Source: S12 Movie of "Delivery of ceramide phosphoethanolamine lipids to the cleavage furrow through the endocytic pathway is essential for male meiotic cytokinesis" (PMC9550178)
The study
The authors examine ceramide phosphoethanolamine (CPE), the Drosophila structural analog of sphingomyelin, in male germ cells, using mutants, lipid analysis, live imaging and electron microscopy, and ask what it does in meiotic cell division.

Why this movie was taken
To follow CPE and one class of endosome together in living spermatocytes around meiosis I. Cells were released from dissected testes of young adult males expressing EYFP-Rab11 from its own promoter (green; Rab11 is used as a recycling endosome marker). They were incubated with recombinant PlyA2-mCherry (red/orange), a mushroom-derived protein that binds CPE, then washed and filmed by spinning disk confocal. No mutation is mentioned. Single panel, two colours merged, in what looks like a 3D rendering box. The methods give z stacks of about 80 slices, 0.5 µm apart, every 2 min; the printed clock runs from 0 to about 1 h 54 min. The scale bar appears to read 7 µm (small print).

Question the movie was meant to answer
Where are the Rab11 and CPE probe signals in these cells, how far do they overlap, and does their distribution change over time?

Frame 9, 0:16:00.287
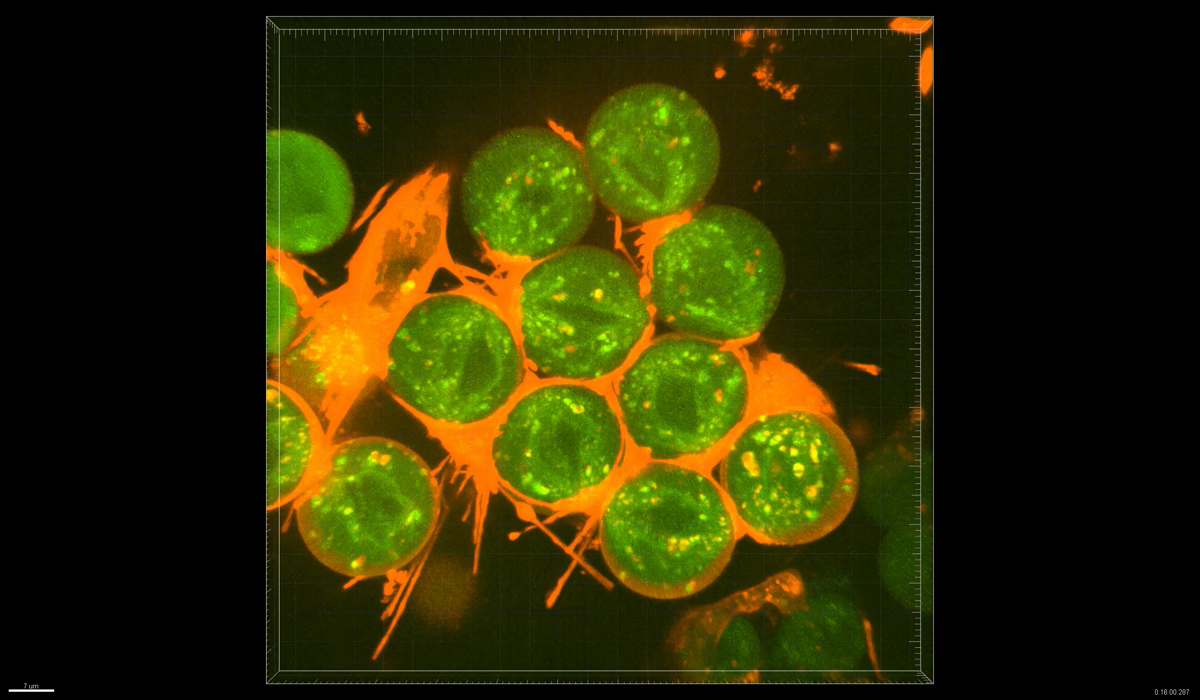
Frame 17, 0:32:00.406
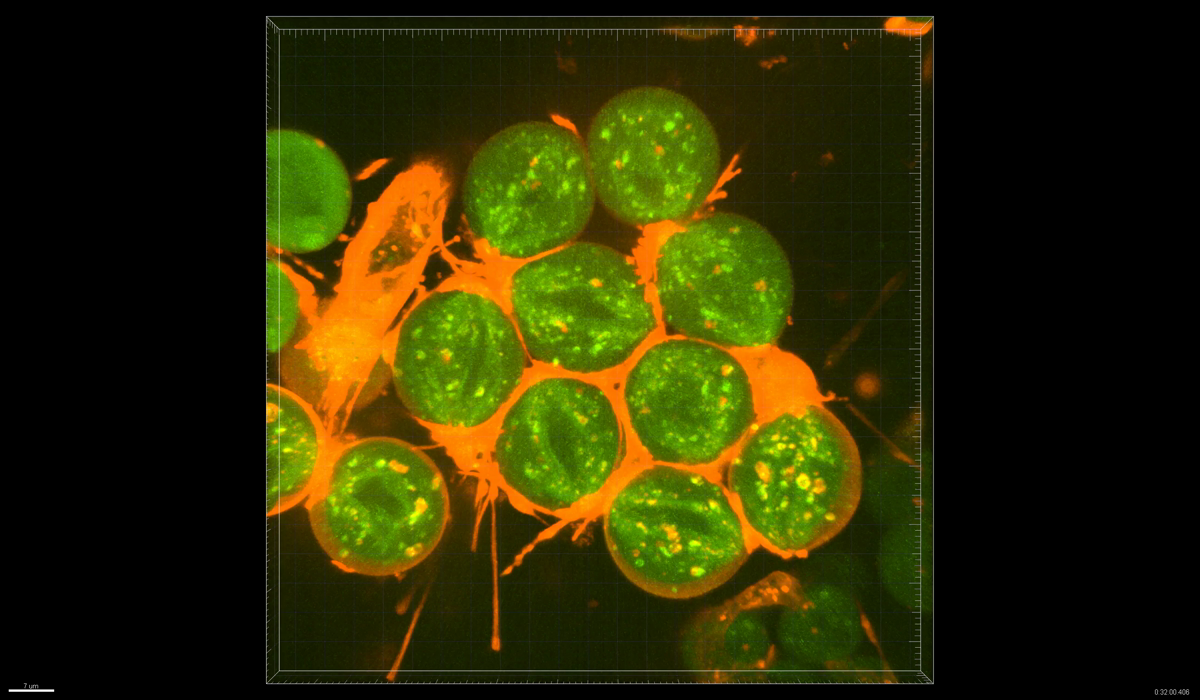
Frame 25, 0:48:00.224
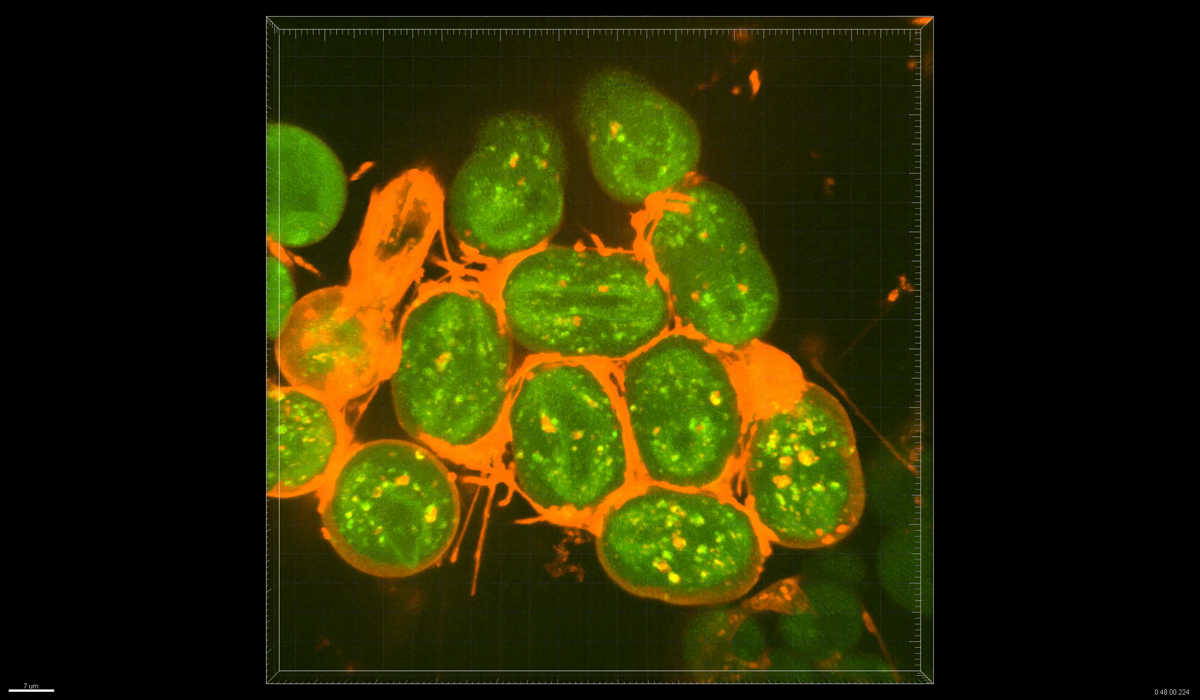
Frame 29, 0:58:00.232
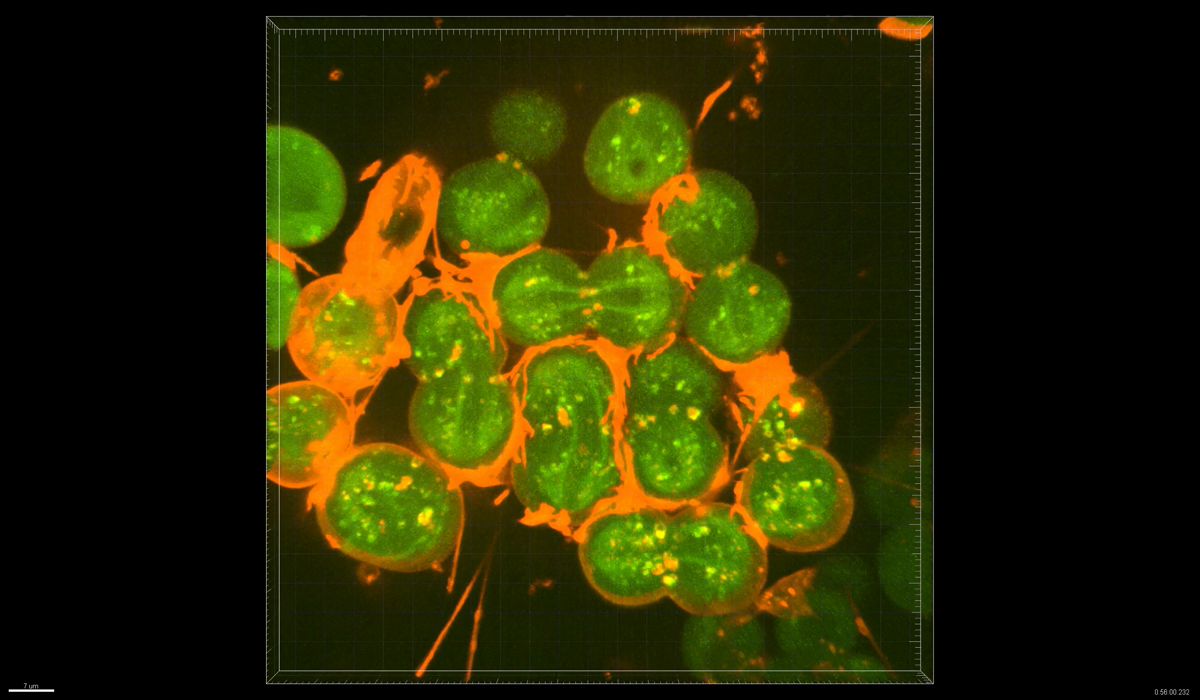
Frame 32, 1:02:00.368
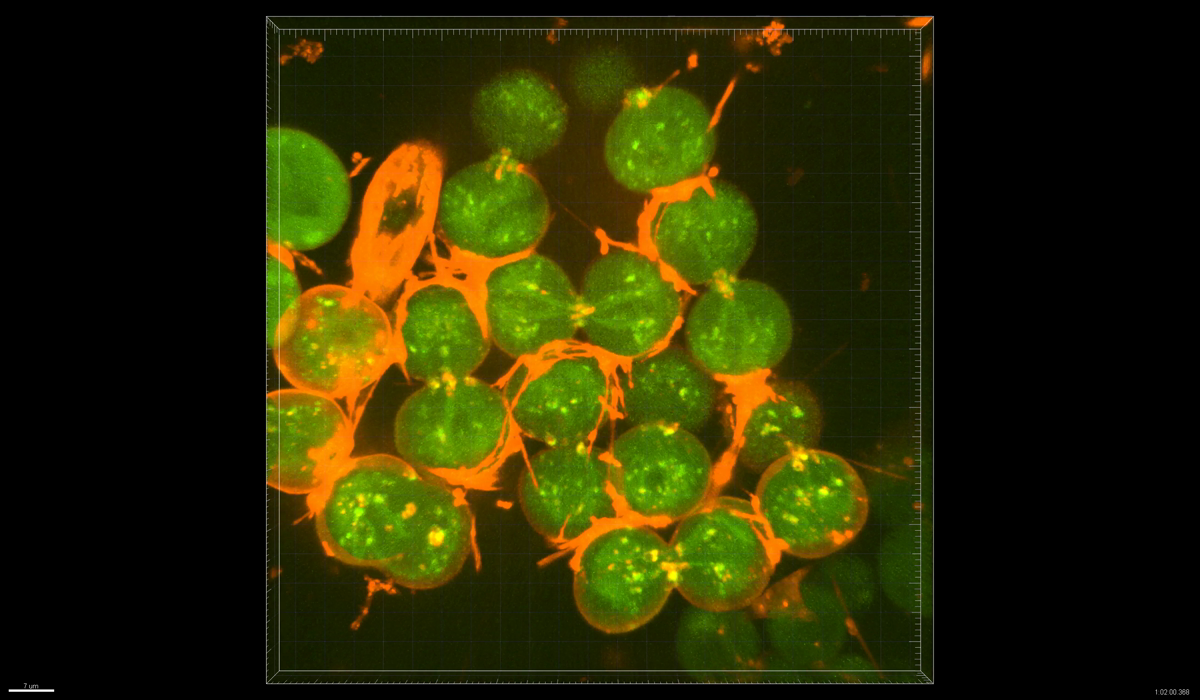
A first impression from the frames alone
Two Rab11 populations take opposite positions: small probe-poor puncta favour the spindle ends, large CPE-rich bodies stay beside the spindle middle. Frames: in the central cell, small Rab11 puncta and streaks converge toward both ends of the dark lens. In the lowest and lower-middle cells, the larger probe-bearing bodies lie beside or across mid-spindle (about frames 14-25) before any furrow, and stay in the division plane as it cuts in. Knowledge: Rab11 organelles are reported at the equator of fly spermatocytes and endosomes elsewhere move to poles. Inference: one Rab compartment may be sorted by cargo, size or motor. CPE-rich bodies may lack dynein, carry a plus-end motor, or be too large to enter dense asters. This would make equatorial recruitment a property of a lipid-defined subset, with prepositioning preceding furrowing.

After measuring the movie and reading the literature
Large lipid-rich bodies lie near future division plane
In one filmed group of nine dividing fly sperm-precursor cells, the largest bodies carrying the lipid probe lie nearer the future division plane than the small recycling-endosome specks tens of minutes before the cells pinch, but the pattern did not clearly repeat in a second movie and its cause was not tested.

The deciding tests cannot be run on this file: it is a merged projection with no depth, microtubule marker or inert particles. Repetition, which could be tested, did not come out clearly for the claim.

The movie shows one cyst of fly spermatocytes passing through meiosis I, with Rab11 in green and a CPE-binding probe in orange. The first reader saw small Rab11 specks toward the spindle ends and large probe-bearing bodies beside the spindle middle before any furrow.

That arrangement is measurable here. Over frames 1-21, large probe-rich bodies lie nearer the future division plane than small probe-poor puncta in nine of nine cells, or seven of nine with the loosest size cut. Random rotation of the axes never reproduced the large-body bias in frames 1-8 (0/200) and seldom did in 9-16 (p 0.015). It is weaker later (p 0.06, 0.03) and not significant during ingression (p 0.295). An earlier metric lost significance from frame 16. Individual bodies vary: 29 of 42 tracks are equatorial on average, and one cell with 13 tracks is split. The bias starts earlier than reported, within frames 1-8.

The reader's explanation is only partly supported. The large bodies show no clear Rab11 excess in six of nine cells, although occlusion in the rendering could hide it. The paper's overlap with the probe is low for Rab11 and high for Rab7. Small probe-rich bodies are not equatorial, and across all spots probe content goes with a slightly more polar position. Size goes with equatorial position among probe-poor and probe-rich bodies alike. Yet size is not enough: at similar size probe-rich bodies are nearer the equator, and large probe-poor bodies are unbiased against rotation.

I favour, at about 50%, exclusion of large late-endosome-like bodies from asters that are rich in ER. What is seen is projected position and its association with size. Exclusion, identity and motors are untested.

In the Rab7 movie large bodies lean the same way in four of five cells, but not significantly. Wild-type cells with probe alone show no clear bias in any of three. So the claim is limited to nine cells of one cyst.

The source paper covers the furrow stage: Fig 6Q plots CPE-bearing Rab11 volume concentrated at the furrow while bulk Rab11 is not, and it cites Rab11 at the poles and then the equator. What is left is the pre-furrow bias and its link to size, neither of which I found in the parts I read.

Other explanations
1. One Rab11 compartment sorted by cargo or lipid (first reader), about 20%. For: the similar-size probe-rich vs probe-poor difference. Against: small probe-rich bodies are not equatorial; no linear probe effect among large bodies; probe goes with more polar overall; no clear Rab11 excess in 6 of 9 cells.
2. Different organelles rather than two Rab11 populations. This concerns identity and is compatible with the best explanation; about 60%. For: S11 large bodies are Rab7+probe; Fig 5Q overlap about 0.2 for Rab11, 0.7 for Rab7. Against: 3 of 9 cells have large bodies with green excess; Figs 5N-P and 6N-P show colocalising bodies.
3. Geometry, rendering or projection artefact, about 15%. For: no z, blending, size cannot be separated from brightness, later bins weaken. Against: within-outline rotation null, nearly round cells early on.
4. Chance from few long-lived bodies in one synchronous cyst, about 15%. For: 42 tracks, 13 from one cell; 0 of 2 other movies significant; uncorrected one-sided tests. Against: 9/9 cells and parameter stability.

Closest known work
Nearest opened: PMC9550178 (source; passages and Figs 5-6). Same: CPE-bearing bodies gather at the division plane while bulk Rab11 does not; cites Rab11 poles-then-equator. Different: furrow stage only. Left as new: the bias tens of minutes before the furrow and its association with body size, in one cyst.
PMC4006750 (opened, passages): Rab11 at the equator of telophase spermatocytes needs GOLPH3; no CPE, size or pre-furrow comparison.
PMC6713755 (opened, passages): ER concentrates at the spindle poles of fly spermatocytes independently of dynein; not endosomes.
PMC11050551 (abstract only): COPII foci along astral microtubules and at the poles, not the furrow; different organelle.
PMC6163544 (abstract only): RAB5 vesicles cluster at mitotic poles; different cell and Rab.
PMC12852427 (abstract only): large Annexin A2 structures in mitosis lie at the cell periphery along astral microtubules; different body.
A check returned no paper on late endosomes at the equator before the furrow.

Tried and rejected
- Probe content alone sets position: rejected (small probe-rich bodies not equatorial; no linear effect among large bodies).
- Size alone sets position: not upheld (similar-size difference, and large probe-poor bodies unbiased against rotation).
- Bodies stay in the plane during ingression more than chance: not significant (frames 25-28).
- Earlier metrics: |u| with partly manual axes gave the large-versus-small-probe-poor ordering in most cells, but not in K, and only barely in G in frames 12-16; |u| over radius lost significance in frames 16-24. Replaced by rank within outline, which was chosen after seeing those results.
- Absence of Rab11 from negative unmixed green: not claimed, because of likely occlusion.
- S14 and S18 as controls: not usable before furrowing. Cell K as control: its axis at frame 24 is unknown.

